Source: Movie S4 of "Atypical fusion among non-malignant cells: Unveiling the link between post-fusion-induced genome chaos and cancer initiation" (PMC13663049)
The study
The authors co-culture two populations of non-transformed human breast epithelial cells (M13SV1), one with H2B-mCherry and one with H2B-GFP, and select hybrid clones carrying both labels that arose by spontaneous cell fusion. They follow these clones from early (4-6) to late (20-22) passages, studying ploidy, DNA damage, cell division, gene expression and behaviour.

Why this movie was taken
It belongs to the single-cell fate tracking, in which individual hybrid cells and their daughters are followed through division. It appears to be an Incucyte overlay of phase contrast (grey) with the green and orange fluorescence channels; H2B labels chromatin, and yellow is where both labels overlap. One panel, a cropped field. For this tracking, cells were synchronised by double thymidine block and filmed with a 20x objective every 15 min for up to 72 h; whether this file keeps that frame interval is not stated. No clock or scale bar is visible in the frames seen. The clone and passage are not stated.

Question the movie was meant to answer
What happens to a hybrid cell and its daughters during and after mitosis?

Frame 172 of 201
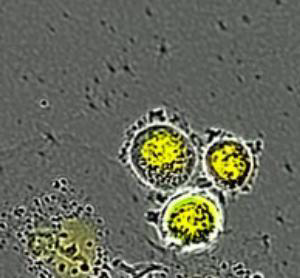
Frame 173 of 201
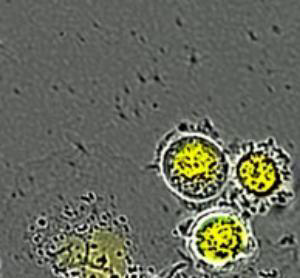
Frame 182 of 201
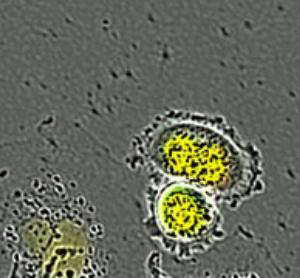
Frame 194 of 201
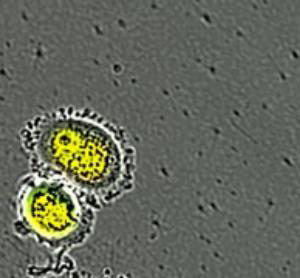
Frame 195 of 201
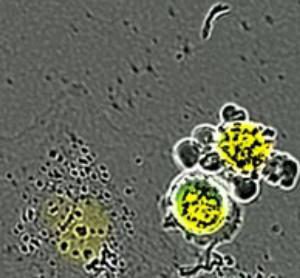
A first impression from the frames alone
Sisters that looked fully separated probably re-fuse, about 93 frames after furrowing. Seen: at frame 173 each sister has its own bright rim and one H2B area, with ruffled space between them. By 178 one smooth oval outline encloses both H2B areas, and it lasts to 194 with no rim between the lobes. The earlier notes place the loss of rims within one frame, near 175. Established: furrow regression after failed cytokinesis usually comes much sooner, while the intercellular bridge is still open. Inference: either a thin bridge stayed open for most of a day (if frames are 15 min apart) and then widened, or a hybrid clone born by fusion is still fusion-competent and sisters fuse again. Either route would make a binucleate cell after an apparently successful division, so scoring daughters soon after mitosis would miss it. The main rival is one thick cell sliding over the other.

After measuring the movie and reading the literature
Two sister cells join about 93 frames later
In one sister pair, two daughter cells that looked separate for about 60 frames became one outline with two nuclei about 93 frames after dividing, an event the authors themselves present this movie to show.

First, what could not be tested: there is no membrane or cytosol marker, no z-stack and no midbody label, so cytoplasmic continuity and its cause are inferred. The count is one sister pair.

A hybrid cell cleaves at frame 80 into a larger and a smaller daughter. They crowd against a third hybrid for about 30 frames, then stand apart, each with its own bright rim, from about 113 to 173. At 174 the facing rims fade; from 175-176 one oval outline surrounds both H2B areas and lasts to 194. Brightness between the nuclei falls from about 200 to 53, while the border with the third cell stays high. The first reader's observation is right, including the interval of about 93 frames.

Is it fusion? Against it: the same sisters lost and regained their visible border in 84-110, with similarly low scores; the fluorescence overlay itself darkens this measure; the summed H2B area falls 14% by 194; and in Hodgkin cells some apparent sister fusions later rounded up as two cells. For it: the outline is stable for 20 frames, and at 195 the oval becomes one blebbing body holding both H2B lobes while the neighbour survives. I put a true merger at about 80%.

Other movies do not settle it. In S5 two cells from one division keep a border until 102 and share one rounded outline at 103-116, but a small rimmed body is there again from 118-122, so it may have been covered and re-emerged. In S15 the border fades early and the lobes later look apart. There are no clean repeats in four movies opened.

The route is untested. An uncut bridge that widens fits published precedent and the third cell's failure to join, but ruffles hide any bridge. Renewed fusion competence has no direct support and is not excluded.

The event is the authors' own: this file is titled 'Two hybrid daughter cells fuse together during mitosis', and re-fusion is in the abstract, scored in Fig. 3a-b and discussed beside Reed-Sternberg cells. The Fig. 3 image was not available. Nearest outside paper opened: PMC4416800, where bridges between Hodgkin sisters regress to give binucleate cells. What remains is a timing detail: in this pair the merger is long after cleavage, so 'during mitosis' is loose, and the merged cell appears to die about 20 frames later. Confirmed, already reported, low interest.

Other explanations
1. One cell lying over the other without fusion: about 15-20%. For: reversible overlap at 84-111, no membrane marker, S5 re-emergence, and Hodgkin sisters that seemed to fuse but rounded separately 31 h later. Against: 20 stable frames with one outline and one blebbing body.
2. Ordinary early furrow regression: about 2%. Against: separate rims from about 113 to 173.
3. Engulfment of the small sister: about 3%. Against: no inner cell outline or vacuole seen in phase.
4. Fresh membrane fusion in a fusion-prone clone, as the route: about 30%. Against: the touching third hybrid does not join (1 of 1 neighbour). No direct test.
5. Merger triggered by mitotic entry, as the file title 'during mitosis' suggests: not excluded. In S5 the larger cell rounds at 102, just before the outlines join. In S4 no chromosome condensation or later division is seen, but the overlay texture is too coarse to score condensation.

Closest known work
Nearest: PMC13663049 (source, opened): the same event in the same movie; only the timing and the later death are not in the passages read.
PMC4416800 (opened), nearest outside paper: Hodgkin lines, sisters finish furrowing, stay joined by a thin bridge that regresses to a binucleate cell (3.2%); 0.8% are false fusions. Same kind of event; cell type differs, and there the bridge was seen.
PMC5432067 (opened): restates re-fusion of tethered Hodgkin sisters.
PMC6721694 (opened): heat-shocked cancer cells; spontaneous fusion of cell pairs 0.2-0.4%; cites irradiated HeLa sisters drawn back into a binucleate cell.
PMC3870723 (Rengstl 2013): not open to me, known only through papers citing it.
Left as new: the roughly 93-frame delay in one pair.

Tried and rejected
Gap brightness as sole proof: rejected (overlay darkens blue; reversible dips at 84-110). Movie S5 as decisive support, claimed in my first draft: withdrawn, because a small rimmed body with H2B is present again after mitotic exit. S15 as a repeat: withdrawn. H2B area as proof against stacking: weakened by the 14% fall to frame 194. Search for a bridge in phase: inconclusive. Spliced or repeated frames: none found. Frequency in parental cells against hybrids: not testable, no parental movie listed. Fig. 3: unavailable.

